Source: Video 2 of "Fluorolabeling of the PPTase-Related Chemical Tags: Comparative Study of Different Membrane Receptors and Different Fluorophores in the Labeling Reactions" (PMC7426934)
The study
The authors fuse short peptide tags to membrane receptors and to nerve growth factor, attach dyes or quantum dots to the tags with PPTase enzymes, and compare how the labelling performs in living cells.

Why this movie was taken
It is part of a comparison of two tags, ACP and S6, on the receptor TrkA. A living SHSY5Y cell (human neuroblastoma line) expressing S6-TrkA had its tag biotinylated by Sfp synthase and was then given streptavidin-coated Qdot 655. Single panel; Qdot signal is shown in red to yellow on black. The methods describe TIRF imaging of Qdots (488 nm laser, 90 nm penetration depth) at 37°C. 500 frames, total 10.5 s, so about 21 ms per frame; no printed clock. The scale bar is unlabelled, about 10 µm if the methods' pixel size applies.

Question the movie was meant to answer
Where do Qdot spots appear when TrkA carries the S6 tag, and how do they behave over time?

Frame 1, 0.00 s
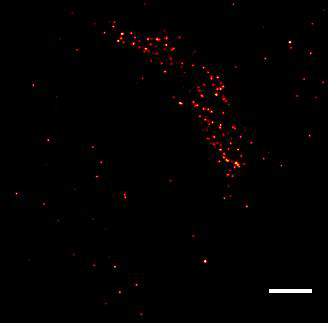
TrkA is the receptor tyrosine kinase for nerve growth factor. It crosses the plasma membrane once, and when NGF brings receptors together they phosphorylate each other, signal for neuronal survival and differentiation, and are often internalised. Here TrkA carries the short S6 peptide on its extracellular side. Sfp synthase covalently attaches a biotin-bearing phosphopantetheine arm to a serine in S6, and streptavidin Qdots then bind the biotin. Only tag exposed at the surface should be labelled, so each Qdot marks one or a few receptors, and TIRF restricts the view to those near the coverslip. The movie asks where these receptors lie and whether they diffuse, are confined or stay put; over 10 s it samples membrane motion, not turnover.

The cell already displays labelled TrkA: about a hundred resolvable Qdot spots crowd a curved band, roughly 45 µm long if the bar is 10 µm, which is probably the adherent membrane of an elongated cell. Most receptors appear as separate points, with brighter groups near the band's lower end that could be receptor clusters, labelled endosomes, or simply unresolved neighbours. The sparse spots elsewhere are probably Qdots stuck to the glass, useful as immobile references if they stay still. A single frame cannot show mobility.

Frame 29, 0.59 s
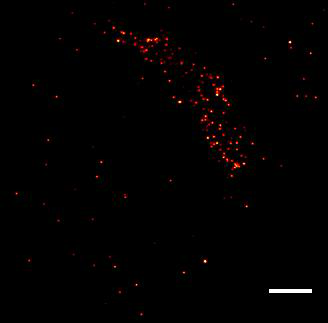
The labelled TrkA receptors are diffusing in the plane of the membrane, because over 0.6 s the fine pattern of Qdots inside the band is rearranged while the cell's outline holds. Followed from frame to frame, about two-thirds of the receptors that can be tracked wander more than 0.1 µm within 0.2 s (if the bar is 10 µm), a scale plausible for a lipid-embedded receptor slowed by cytoskeletal or protein contacts. Not all behave alike: the bright group near the lower end keeps its place and a strong spot on the band's inner edge jitters by only 0.2–0.3 µm, so those receptors may be confined, clustered or held in endocytic structures.

The sparse Qdots outside the band support the earlier reading that they are stuck to the glass: they stay within about 0.03 µm over the same 0.2 s while several brighten, fade or vanish. That is Qdot blinking, so a spot that appears or disappears within the band need not be a receptor arriving or being internalised. Because blinking leaves glass-bound Qdots in place, it cannot by itself produce the displacements seen in the band.

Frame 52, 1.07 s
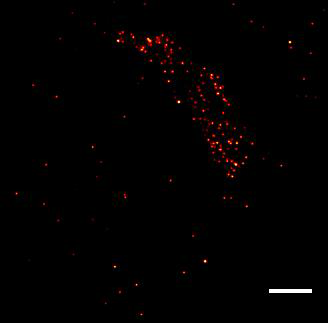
Labelled TrkA keeps shuffling locally within the membrane, with no sign of net flow along the cell. Spots trade neighbours over a few tenths of a micrometre to about a micrometre, while the band keeps its outline and its sparser stretch near the upper bend. There, on the inner side, a lone receptor with no close neighbours wanders back and forth over about 0.5 µm, while a Qdot 2 µm away holds still, so neither stage drift nor blinking in a crowd explains this movement.

The receptor groups differ in stability. A tight group on the outer edge near the middle of the band stays together for most of the interval, then loosens into separate spots by 1.07 s, so at least some of its members were probably brief neighbours rather than a stable complex, although blinking could contribute. The lower-end group remains but changes internally, so the site persists more clearly than a fixed set of receptors. The inner-edge spot moves only about 0.2–0.3 µm, consistent with confinement, while its dimmer companion, about 1.4 µm away, fades in place, as expected for blinking.

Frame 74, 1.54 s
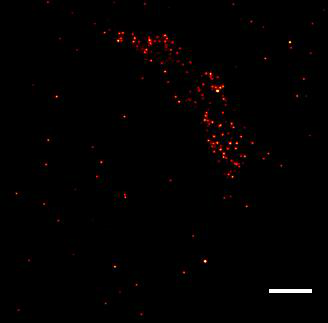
TrkA receptors keep moving locally, but some patches of membrane repeatedly hold several at once. On the outer edge near the middle of the band, loosely spaced Qdots draw together from about 1.16 s, form a compact bright group by 1.30–1.39 s, and remain close with a changed arrangement at 1.54 s. This appears to be roughly where the earlier group loosened, so the site may be a transient trap, perhaps a cytoskeletal corral or an endocytic site. Chance crowding and Qdots blinking back on could also contribute, and proximity does not show receptor dimerisation or signalling.

Groupings elsewhere are also temporary: the bright knot in the upper arm loosens, while a short row of receptors gathers along the inner edge lower down. The inner-edge spot again barely moves, and its companion brightens again about 1.4 µm away, where it had faded, so it was blinking rather than leaving. The cell outline is unchanged, and nothing indicates directed transport.

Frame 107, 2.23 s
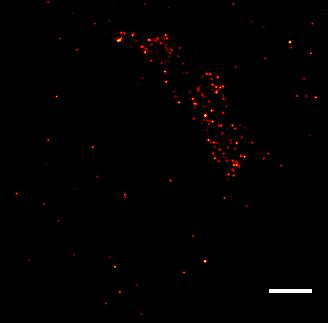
Labelled TrkA shows a fixed minority within a mobile majority. Some Qdots in the cell band hold the same positions across this 0.7 s while their brightness changes; one at the rim of the outer-edge group, lit from about 1.8 s, is as still as those on glass. Yet about two-thirds of the receptors that can be followed still wander more than 0.1 µm in 0.2 s. The lone receptor by the upper bend shows this without crowding: it travels about 0.9 µm between 1.07 and 2.08 s, then part of the way back. The outer-edge group dims around 1.75 s and recovers by 2.0–2.2 s, which blinking of its fixed members and short-range movement of the others could both produce.

Other sites do change. On the inner edge, a short column of receptors gives way to a bright pair by 1.89 s and one intense spot by 2.10 s, while the upper tip's separate spots give way to a compact bright patch by 2.23 s. Short-range convergence could explain both, but so could some Qdots going dark as others brighten. The lower-end group persists. The fixed receptors may be held by cytoskeletal or endocytic contacts, with no visible directed transport.

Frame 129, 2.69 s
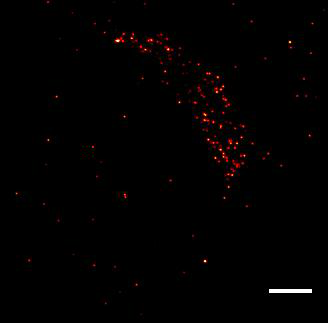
Labelled TrkA appears to combine anchored sites with locally mobile receptors, and the inner edge now separates the two better. Mid-band, two sites about 1.2 µm apart take turns as the brighter: the upper is intense at 2.23–2.31 s, the lower dominates at 2.55–2.61 s, and both are visible at 2.69 s. The lower scarcely shifts, while the upper jitters by a few tenths of a micrometre. The earlier intense spot was therefore more likely one blinking Qdot site beside another than receptors converging.

Higher on the inner edge, a closely spaced pair becomes one brighter spot at 2.55–2.61 s, then two dimmer ones roughly 1 µm apart, while the Qdot just above stays fixed. That could be a brief encounter between mobile receptors, but blinking could mimic it, and it does not establish dimerisation. The upper-tip patch stays compact and bright throughout, suggesting confinement or clustering, and the lower-end group persists. The cell outline holds, with no directed transport.

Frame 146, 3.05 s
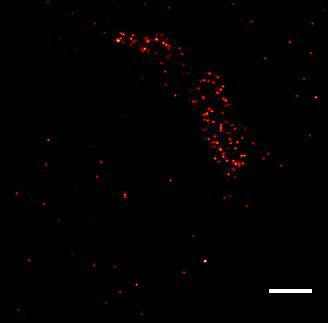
Labelled TrkA still mixes slow and mobile receptors, and the clearest event is a handover of emission between two sites on the inner edge. The long-tracked spot stays put to about 2.86 s, dims at 2.92 s and is dark by 2.99 s. Its companion, about 1.7 µm away and faintly visible from 2.82 s, becomes the brighter one. Because both emit together before the switch, this is blinking of two slowly moving receptors, not one hop or internalisation. The companion itself shifts only a few tenths of a micrometre.

Most receptors elsewhere keep moving: about 60% of those that can be followed wander more than 0.1 µm in 0.2 s. In the mid-band pair, the upper site flares at 2.92 s, then gives way to several close points, and just beyond it a short column of receptors is resolved by 3.05 s. Diffusion within small domains or staggered blinking would fit both. The upper-tip and lower-end groups persist, while a Qdot just beyond the latter goes dark, which need not mean membrane retraction.

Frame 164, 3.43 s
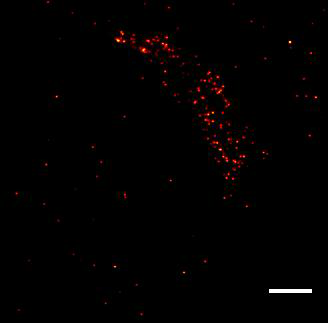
Surface TrkA continues to mix slow and mobile receptors, and the two on the inner edge confirm that a spot can vanish without its receptor leaving. The long-tracked receptor, dark by 2.99 s, is back at its old site by 3.18 s and glows beside its neighbour about 1.7 µm away at 3.22–3.24 s, before both dim. This supports the earlier reading of two blinking, slowly moving receptors rather than a hop or internalisation. The bright patch on the inner edge of the upper arm also stays put as it brightens, perhaps several receptors held at one site.

Elsewhere the receptor pattern is less fixed, and about two-thirds of the receptors that can be followed wander more than 0.1 µm in 0.2 s. The short mid-band column breaks up from about 3.2 s, and the lower-end group, compact through 3.30 s, is looser and dimmer by 3.43 s, so it is less stable than earlier notes implied. Local diffusion or some Qdots going dark could explain both. Faint Qdots dot the sparse stretch at the upper bend, suggesting continuous membrane there, perhaps with fewer labelled receptors or lifted slightly from the glass.

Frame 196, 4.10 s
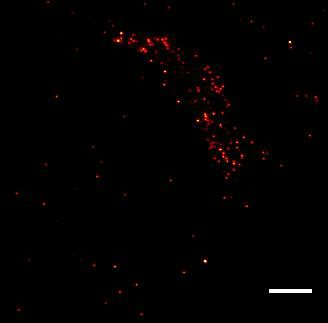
Labelled TrkA shows a compact group building up on the inner edge at mid-band while most receptors that can be followed elsewhere keep diffusing. Several receptors there brighten from about 3.66 s and form a tight cluster by 3.77 s, which keeps its place to 4.10 s while its internal pattern shifts; one member stays fixed as the others move around it. Small-domain diffusion or Qdots turning on could build this group. A bright Qdot about 2 µm further toward the edge at 4.10 s is lit for only a single 21 ms frame, so it is a blink rather than a receptor that moved outward.

On the inner edge near the bend, the long-tracked Qdot brightens by 3.54 s and then stays within about 0.1 µm. Above it, the lone receptor that had wandered more than a micrometre now stays within about 0.3 µm, perhaps a temporary arrest in a cytoskeletal corral or endocytic contact. The next Qdot up is as still as those on glass, so it may be stuck there. A gap about 3 µm wide persists inside the band, perhaps membrane lifted from the coverslip or excluding TrkA.

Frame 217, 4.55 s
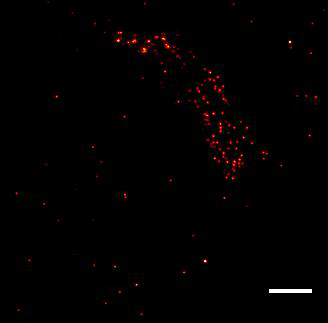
Labelled TrkA still occupies much the same membrane sites, and the compact group on the inner edge at mid-band now looks like a lasting site with a changing set of glowing Qdots. Its brightness drops by 4.17 s, yet a short column of receptors is still there at 4.55 s. The earlier build-up therefore probably included blinking as well as short-range movement.

The outer-edge group above mid-band is bright at 4.06–4.17 s, flickers to about 4.48 s at nearly the same place, and dims by 4.55 s. A fixed Qdot at its rim and slowly wandering receptors beside it would fit this pattern. The inner-edge patch in the upper arm dims at first and is brighter again from about 4.4 s, staying compact. Neighbouring receptors in both regions rearrange on a submicrometre scale, and about 60% of the receptors that can be followed in the band wander more than 0.1 µm in 0.2 s, so local diffusion continues alongside the durable sites. The gap inside the band persists, and nothing suggests directed transport.

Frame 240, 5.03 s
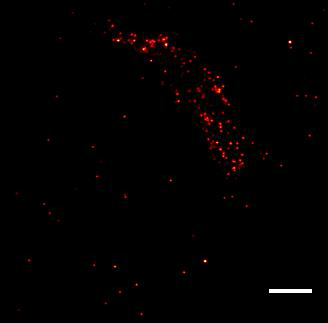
TrkA receptors keep lighting up at the same few membrane sites even though most receptors that can be followed, about two-thirds, are diffusing. The outer-edge group above mid-band is loosely spaced at 4.55 s, becomes compact and bright by 4.80–4.86 s, and stays so to 5.03 s. Its brightest point shifts by about a micrometre as it forms, so local receptor movement probably contributes, but different Qdots turning on in turn would look similar. Its renewed brightness where it glowed at 4.1–4.5 s favours a persistent site over chance crowding. The row of receptors just below it holds its alignment, perhaps along the cell's edge.

At mid-band, the inner-edge group rebuilds from about 4.71 s, while the short column beside it scarcely moves. The isolated inner-edge Qdot fades by 4.86–4.94 s, then returns in place with a second one about 1.9 µm away, again indicating blinking of slow Qdots. The band shows no net flow.

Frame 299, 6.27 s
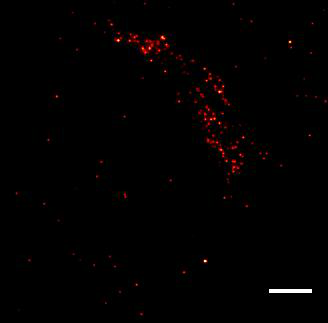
Labelled TrkA now separates into a few durable landmarks and a changing majority. Over this longer 1.2 s interval, a receptor diffusing at about 0.1 µm²/s, plausible for a mobile membrane receptor, would wander about 0.7 µm. Yet the short row on the outer edge keeps its alignment, and the inner-edge pair near the bend stays put while its upper Qdot dims and recovers. That pair still jitters by 0.13–0.17 µm over 0.3 s, several times more than Qdots on glass, so these are probably receptors confined on the cell rather than stuck beneath it.

The outer-edge group remains through 6.06 s with a shifting internal pattern, then loosens by 6.27 s. At mid-band, the inner-edge group thins, flares at 6.06 s and opens into separate points. In the upper arm, the inner-edge patch fills in from about 5.64 s and takes a growing share of the arm's signal. Local diffusion and blinking could both contribute. About two-thirds of the receptors that can be followed from frame to frame wander more than 0.1 µm in 0.2 s, so the conspicuous fixed sites are the minority. The overall cell outline and internal gap persist.

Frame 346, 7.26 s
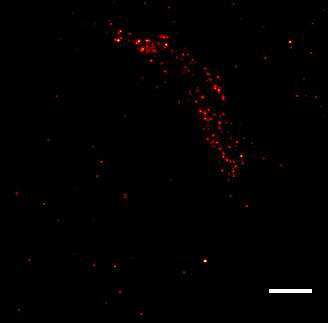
Labelled TrkA keeps returning to lines and patches of membrane rather than spreading evenly. The clearest landmark is a chain of receptors, roughly 5 µm long, on the inner edge near the lower end: individual Qdots brighten and dim along it, but its alignment lasts the full second. Tracked one by one, its members stay within about 0.1–0.2 µm, at the sites they have occupied since the movie began, so the chain is a row of anchored receptors rather than receptors sliding along a line. It probably follows a cell edge, membrane fold or cytoskeletal boundary.

The outer-edge group did not disperse when it loosened at 6.27 s. It is compact and bright again at 6.61–6.92 s, then dims and splits by 7.26 s, when the row below it is reduced to mainly one bright point. The patch in the upper arm becomes steadily brighter. The isolated Qdot near the bend blinks off and on in place, while most mid-band receptors still rearrange. The internal gap persists, with no net flow.

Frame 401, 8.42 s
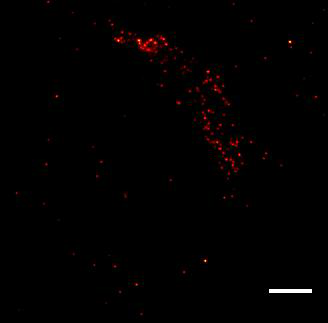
Labelled TrkA holds its larger membrane pattern over this 1.2 s while finer receptor arrangements dissolve and re-form. The lower-end inner-edge chain is clear to about 7.83 s, then its lower half breaks into scattered points by 8.42 s, while its upper fixed members stay in place. The outer-edge row that seemed to be lost returns along the same line by 7.83 s and is still traceable, though dimmer, at 8.42 s. Blinking therefore explains its earlier loss better than receptor dispersal.

The upper-arm patch brightens and rearranges into a loose ring, about 4 µm across. It now carries nearly half of the arm's signal, against about a third at the start, while the arm as a whole is no brighter, so receptors may have gathered here from nearby membrane. At mid-band, two neighbours behave oppositely: one Qdot stays fixed, while a receptor beside it moves about 0.9 µm outward between 7.83 and 8.04 s and becomes the brighter. A small group also becomes visible on the outer side near the lower end by 8.23 s. The isolated Qdot near the bend flickers in place, and there is still no net flow.

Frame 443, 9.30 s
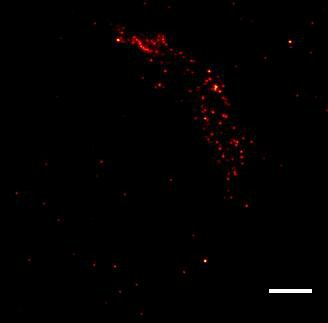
Labelled TrkA in the upper arm redistributes its signal along one side of the patch. The loose ring of receptors is still traceable to about 8.86 s, then an oblique line roughly 5 µm long comes to dominate by 9.15 s and remains at 9.30 s. The ring was therefore probably a passing arrangement rather than the border of a stable domain. The line emerges within about 0.1 s as the patch brightens by roughly a third, too fast for receptors to have gathered over several micrometres, so Qdots turning on, together with small local movements, probably account for it. It may follow a membrane fold or cytoskeletal boundary.

The outer-edge group is steadier: it becomes bright and compact by 8.71–8.86 s, dims at 9.01 s and recovers at the same site by 9.30 s, while the single Qdot above it barely moves. Slow or confined receptors with blinking labels explain this well. The isolated inner-edge Qdot near the bend fades by 8.71 s and stays dark, which need not mean internalisation. About two-thirds of the receptors that can be followed in the band still diffuse, the internal gap persists, and there is no net flow.

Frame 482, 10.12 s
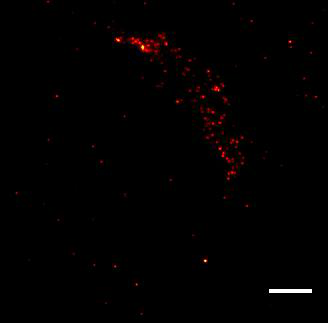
Labelled TrkA in the upper arm shifts from a line to one dominant site. By 9.43 s a single bright point stands out on the former oblique line, and it holds its place to 10.12 s while receptors around it rearrange. This could be several receptors held together, perhaps at an endocytic or cytoskeletal contact, or one or a few Qdots staying on. The line was therefore brief.

The outer-edge group keeps its site and flickers from frame to frame, dim at 10.12 s but bright at 10.08 s. On the inner edge near the bend, a Qdot lights up from about 9.4 s, brightens to about 9.9 s and then stays put; it is probably the one that had gone dark, which would argue against internalisation. The fixed sites of the lower inner-edge chain are again partly lit.

Across the movie so far, S6-tagged TrkA stays concentrated on the cell band, with persistent sites among a majority of diffusing receptors. No net flow or clear internalisation is seen.

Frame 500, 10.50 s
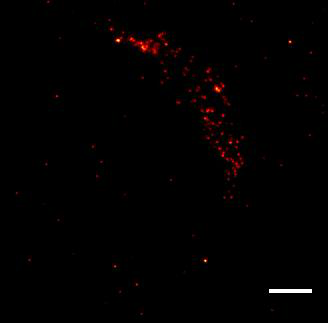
TrkA in the upper arm again lights up as a broad patch rather than one dominant site. The bright point seen at 10.12 s holds until about 10.18 s, then loses its peak, although the signal at its site stays about the same. By 10.50 s it is one of several bright spots in place, with new signal about 2.5 µm along the arm toward the bend. A few Qdots turning on or off and local receptor movement could both produce this; Qdots on glass also look slightly blurred by now, so some of the merging is loss of focus. The Qdot at the arm's tip stays fixed throughout.

The outer-edge group flickers around a steady level from 10.16 s to 10.50 s, so its dimness at 10.12 s was momentary, not dispersal. The lower inner-edge chain is clearer from 10.37 s, while the Qdot near the bend dims in place.

The movie ends with S6-tagged TrkA in the same membrane band. About two-thirds of the receptors that can be followed are still moving and the rest hold fixed sites, although crowding leaves many in the upper arm unresolved.

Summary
TrkA, the NGF receptor, moves in the plasma membrane, where lipid viscosity, protein contacts and cytoskeletal barriers set its mobility. Each Qdot reports one or a few surface-labelled S6-TrkA receptors near the coverslip, but its blinking mimics arrival and loss.

Receptors crowd a curved band about 45 µm long (if the bar is 10 µm) from 0 to 10.5 s. Throughout, about two-thirds of those that can be followed wander more than 0.1 µm in 0.2 s, while Qdots on glass stay within about 0.03 µm, so most of the reshuffling is diffusion, with blinking added. The remaining third hold slow or fixed sites that flicker in place. The outer-edge group dims and recovers repeatedly at one place, for example at 1.75–2.2, 4.55–5.0, 6.25–6.8 and 8.4–8.8 s. From about 6 s the upper-arm patch brightens, passing through a loose ring (8.4 s), a line (9.15 s) and one dominant point (9.4–10.2 s) to a broad patch by 10.5 s. No net flow, edge movement or clear internalisation is visible.

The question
The movie answers most of it for this cell. Location is clear: S6-TrkA Qdots concentrate on one cell's band in every frame, while sparse spots elsewhere are probably stuck to glass, because they keep their positions as they blink. Behaviour is a mixture. The median short-time diffusion coefficient is about 0.05 µm²/s, the middle half spanning roughly 0.014–0.13, all dependent on the bar being 10 µm. A lone receptor by the upper bend, free of neighbours, wanders more than a micrometre (0.65–3.1 s), then stays within about 0.3 µm to 4.1 s. TrkA on human neurons also shows slow, medium and fast states (PMC8708879). Long tracks favour slow receptors, and the upper arm is too dense to resolve fully. In Video 1, ACP-TrkA gives a similar picture: about three-quarters of tracked receptors move this much, against about seven-tenths here at matched sampling. With one cell per tag, no difference between tags can be claimed.

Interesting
The outer-edge group recurs at one place throughout. It contains a Qdot as still as those on glass and slowly wandering neighbours. It could be a confinement zone, such as a clathrin structure or cytoskeletal corral; another receptor kinase, EGFR, switches between free, confined and immobile states within seconds and gathers at coated pits (PMC4648588). Confidence is moderate that the site persists, low about its nature. Sparse labelling with clathrin or actin markers would test this.

A chain of five receptors about 5 µm long on the lower inner edge holds the same positions from 0.00 to 10.50 s, each within about 0.1–0.2 µm. It may follow a membrane fold, actin bundle or cell margin; a few of the fixed sites within the band could instead be Qdots on the glass beneath. Confidence is high for the alignment, low for the cause. A membrane dye, actin imaging and latrunculin would help.

The upper-arm patch rises from about a third to nearly half of the arm's signal after 6 s, while the arm's total changes little and the rest of the band and glass-bound Qdots dim. Receptors may have gathered, perhaps through Qdot crosslinking, or a small area of membrane may have approached the coverslip. Slight late blurring adds to the merged look but cannot explain the gain. Confidence is moderate for the rise, low for the cause. Monovalent Qdots, with a membrane dye under TIRF and widefield, would separate these.

